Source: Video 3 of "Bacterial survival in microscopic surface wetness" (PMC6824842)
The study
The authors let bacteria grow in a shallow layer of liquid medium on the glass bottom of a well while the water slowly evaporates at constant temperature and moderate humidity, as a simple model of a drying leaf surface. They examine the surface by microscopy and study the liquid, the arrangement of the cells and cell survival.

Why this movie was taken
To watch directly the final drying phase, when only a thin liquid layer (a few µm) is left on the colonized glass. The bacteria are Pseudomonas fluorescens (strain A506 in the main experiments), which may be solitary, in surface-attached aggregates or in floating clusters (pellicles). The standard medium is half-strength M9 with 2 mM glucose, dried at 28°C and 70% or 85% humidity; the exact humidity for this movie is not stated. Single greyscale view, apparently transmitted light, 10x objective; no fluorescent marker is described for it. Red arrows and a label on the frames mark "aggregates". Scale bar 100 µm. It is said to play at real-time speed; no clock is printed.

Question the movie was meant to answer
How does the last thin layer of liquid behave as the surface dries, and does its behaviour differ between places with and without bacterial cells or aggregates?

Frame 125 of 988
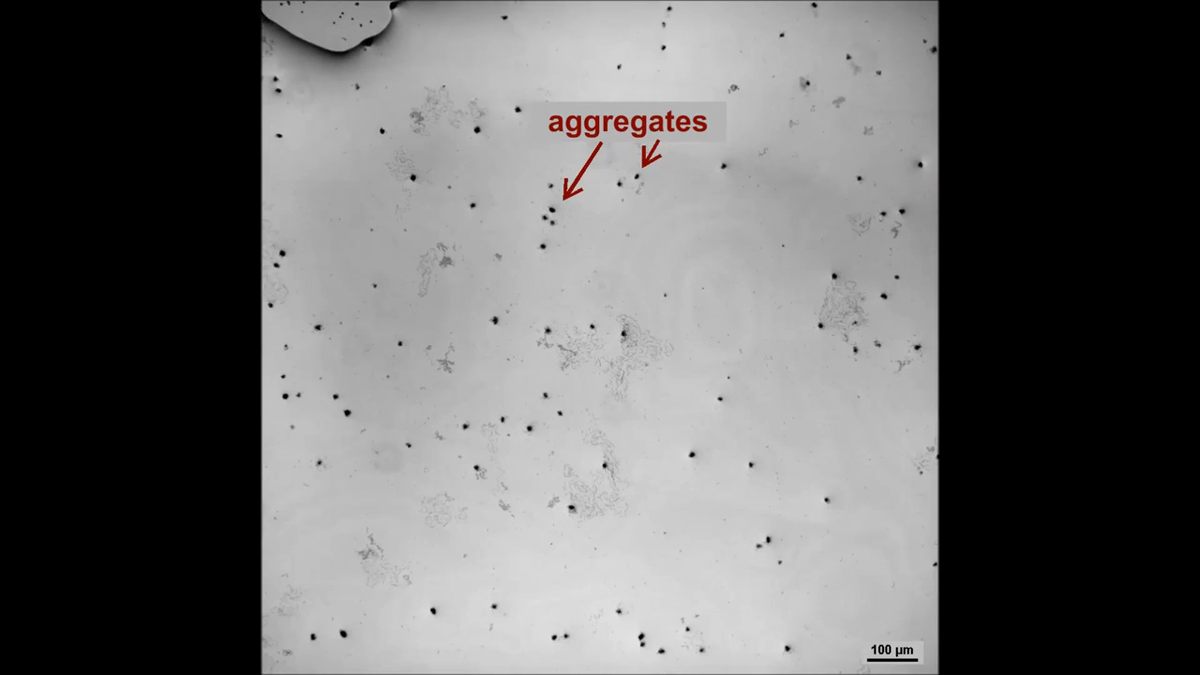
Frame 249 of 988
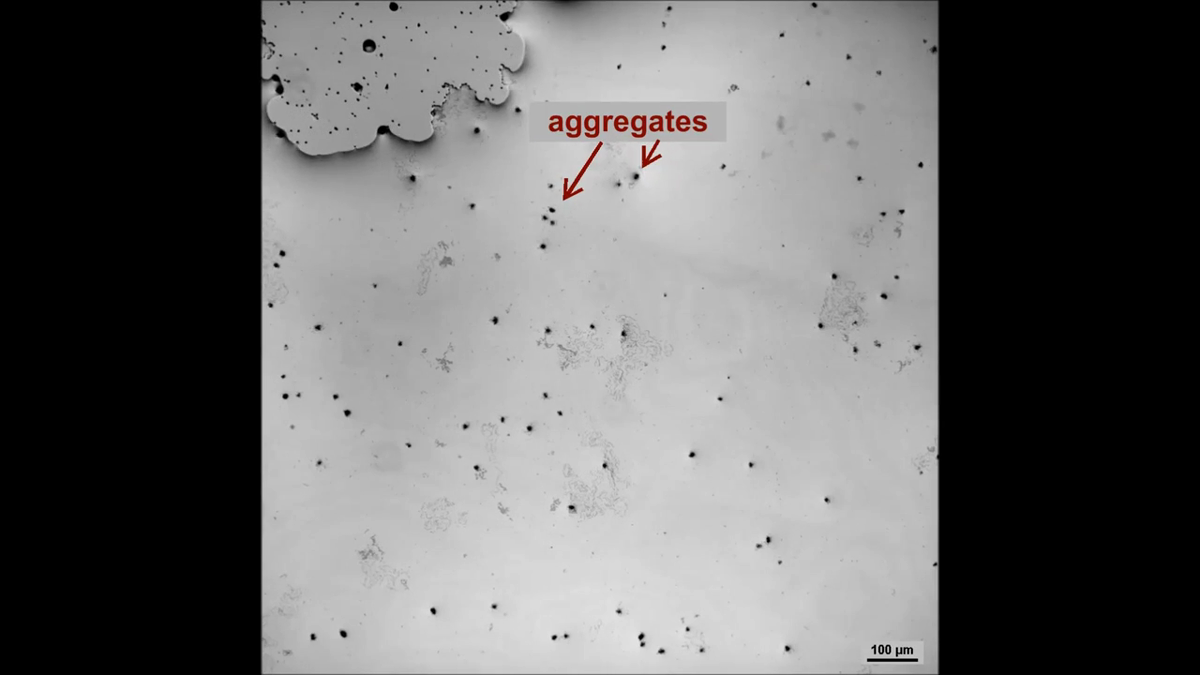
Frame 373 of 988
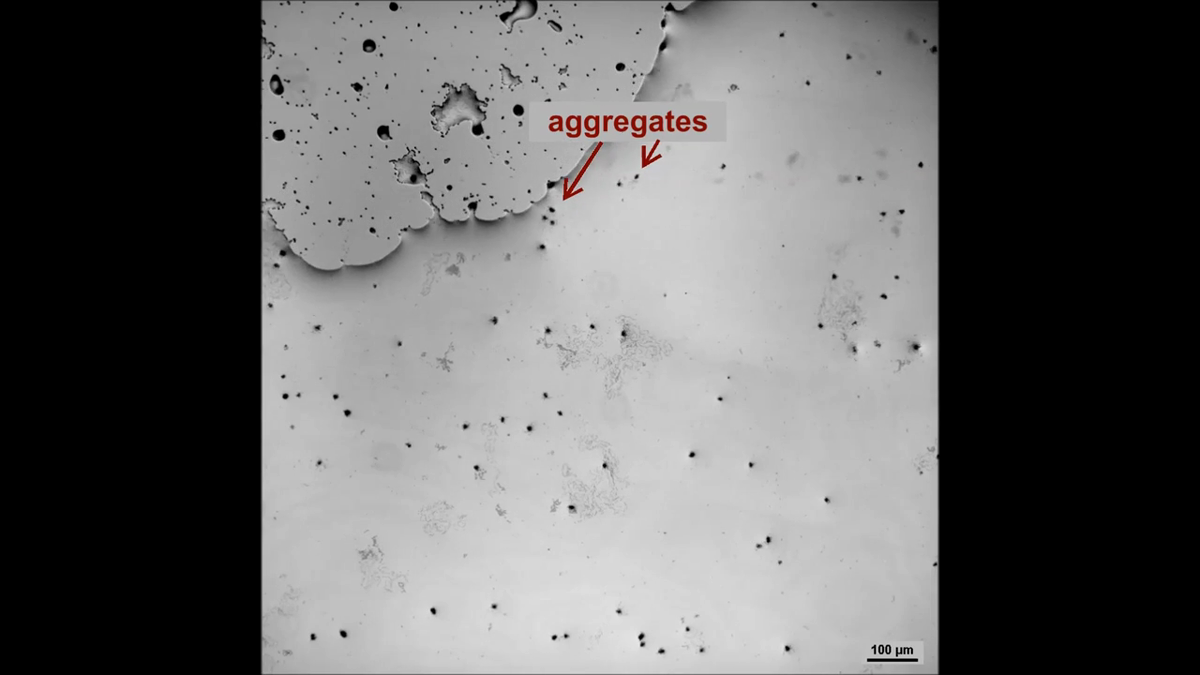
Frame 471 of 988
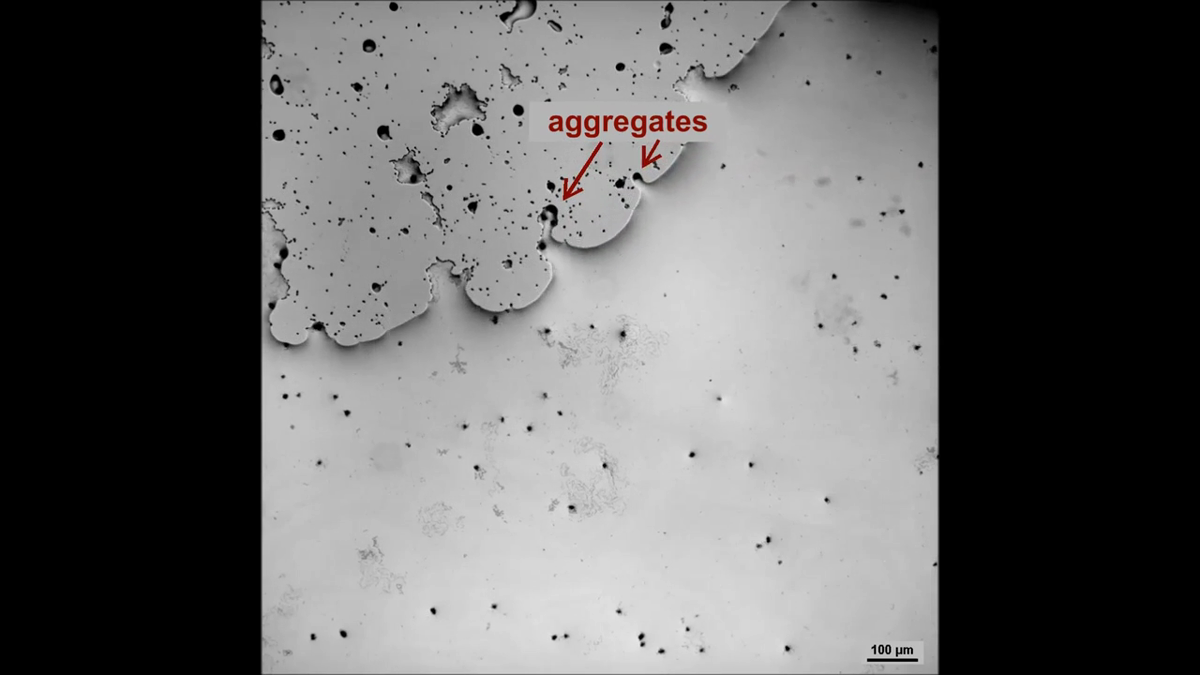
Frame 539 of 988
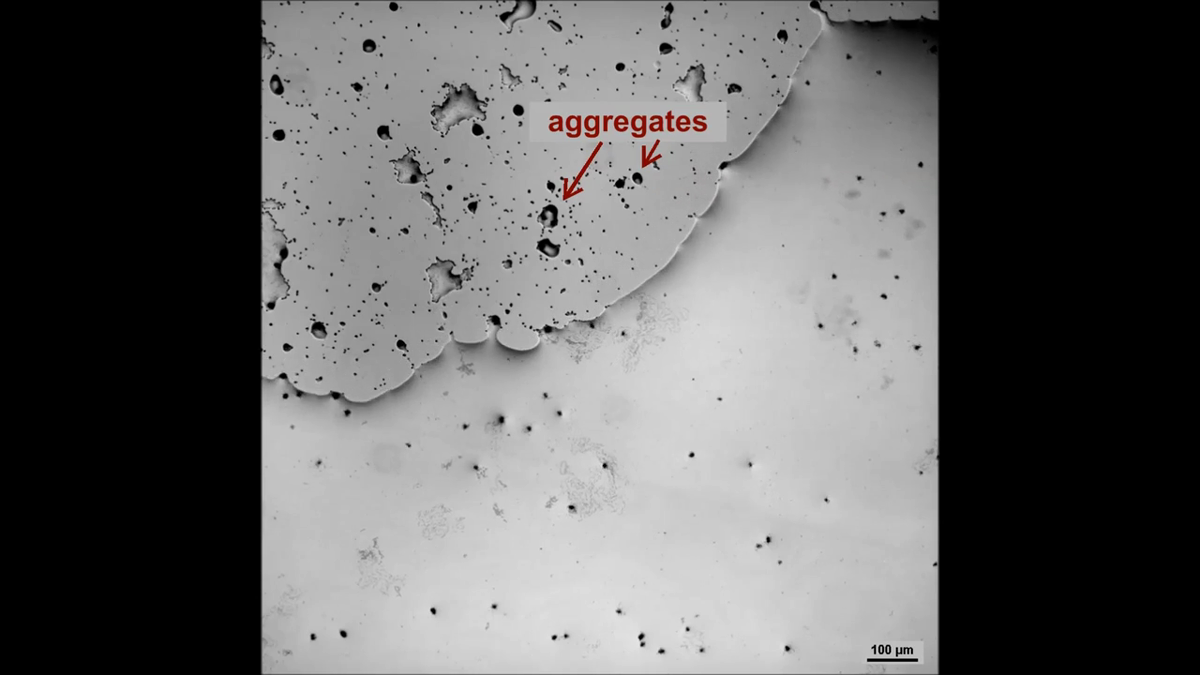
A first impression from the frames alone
Floating patches travel far, turn, and move in opposing directions at the same time. One upper-right patch drifts down and leftward until about frame 250, then turns and moves down and rightward until about 620. By eye its path totals roughly 300 µm, well above the 40-80 µm given in the summary. Meanwhile, over about frames 282-536, the small patch near the angular patch moves roughly 150 µm the other way, toward the main front. Dense aggregates stay fixed throughout. So the film is not simply pushed ahead of the front: the patches act as tracers of a changing, sheared or converging flow. Evaporation-driven, capillary or surface-tension-gradient flow could all contribute. For the bacteria this is late transport of whole clusters just before stranding.

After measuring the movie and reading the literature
Floating bacterial rafts drift on drying-film currents
As the last film of water dries on glass in one movie, seven loose bacterial rafts are carried 270-420 micrometres by changing currents, with one going one way while others nearby go another, and dense attached clumps beside them stay put.

What failed comes first. I proposed that a trough of thin liquid running ahead of the dry edge releases the rafts. A recheck does not establish this. The rafts do speed up after the predicted passage (8 of 8 testable, median 17 to 61 µm per 100 frames), but one common start time fits as well. Among the six upper rafts, start order does not follow the wave (rho 0.31), and the small raft by the angular patch starts about 100 frames too early. My first count of the wave itself was inflated by a search cutoff. Properly counted, 26 of 98 attached clumps show a brief halo before the edge arrives, and 25 of those fit one travelling plane. The wave is real in those clumps; what it does to rafts is open. Also missing are a sterile or bead film, a surfactant mutant and a height map, so the drive of the flow is untested.

The observation itself holds. Seven of nine tracked patches travel 270-420 µm between frames 125 and 621; two hardly move. The first reader's patch covers 353 µm, goes down and left, turns near frame 315, and leaves down and right. The small patch by the angular one covers 161 µm in frames 282-536, left and down, while upper patches go right and down, and then reverses. Eleven of twelve fixed clumps beside them stay within 2 µm, which excludes stage or image drift.

Two details need correcting. That small patch runs mostly along the front, not straight toward it; the front advances on it. And "converging" flow is not supported: fitted divergence changes sign.

In two of two other drying movies, loose patches move while attached aggregates stay still, over 12-99 µm. One far patch in Video 1 does not move, and large reversals occur in neither.

The safest reading is passive carriage of loose rafts by film flow that changes as several dry edges approach. The rafts also lose fine contrast (9 of 9, two partly recovering; 2 of 11 fixed clumps also end lower), which may mean they rise with the liquid surface; that is inference. Capillary redistribution and surface-tension gradients both remain possible.

The paper names floating pellicles, shows pinning, and uses a spacer to limit flow. I found no account of this motion in the text searched, Figs 1, 2 and 5, two supplements to Fig. 2 or the supplementary files. Particle transport in drying drops is well known (PMC6289994). What is left as new is a measured bacterial case, mainly from one movie.

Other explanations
1) Surface-tension-gradient flow from concentrated salt or bacterial surfactant as main drive, 0.3. For: large coherent flow that changes direction; surfactant-driven flow is known for P. fluorescens in corners (PMC9603562). Untested: no mutant, tracer or sterile film. It can act with the capillary drive.
2) Pushing by a single front, 0.07. Against: headings differ by about 90-170 deg at one time, many along the edge. Pushing by two or more fronts, one partly outside the view, is not excluded and is close to the leading explanation.
3) Drift, track swap or compression, <0.03. Against: 11 of 12 fixed clumps still; overlays follow visible patches; Videos 1 and 2 agree.
4) Active swimming of patches, <0.02. Against: neighbours share changing headings. Not tested with dead cells.
5) Lensing by film slope, <0.03. Against: hundreds of µm, with no shift of fixed clumps alongside.
6) For the speed step only: a common start across the field instead of release by a wave. Fits as well as the wave for the upper patches and F; the late starters BOT, angular patch and G could equally be attached.

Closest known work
Nearest opened: PMC6824842 (source, passages and figures): same movies, names floating pellicles, reports pinning; transport is left out of what I read. PMC6289994 (passages opened): inert particles near a receding boundary in drying sucrose drops, with capillary and solutal Marangoni flow (~4 µm/s); same kind of physics, different objects and no reversing rafts in the passages read. PMC9603562 (passages opened): P. fluorescens surfactant drives corner flows over hours; possible drive, different geometry. PMC8076497 (passages opened): review expecting pellicles to affect wetness; no transport in the passages read. Abstract only: PMC9536018 (Marangoni ring near the interface), PMC9476585 (film flow carries bacteria depending on thickness). Left as new: measured long, turning and opposed paths of bacterial rafts just before stranding, in one movie.

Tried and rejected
- First halo-wave count (47 of 49) withdrawn: it took the largest signal before a cutoff, and 21 of 47 picks in the rerun lay at the cutoff. Replaced by interior peaks.
- Trough-locked speed step: survives as before/after (8 of 8), but fails to beat common start times from f50 to f190 (8-9 of 9 faster). The earlier Wilcoxon p = 0.008 only shows a speed-up, not its cause.
- Jump cuts: none seen; largest mean frame change 0.82 grey levels.
- One shared drift direction: rejected.
- Simple vortex, saddle or converging flow: not supported; fit 30-88%, divergence changes sign.
- In-frame dry area only was used for edge distance, so a front outside the view could be nearer; BOT at f641-689 is unreliable.
- Speed in µm/s not given: frame rate not available.

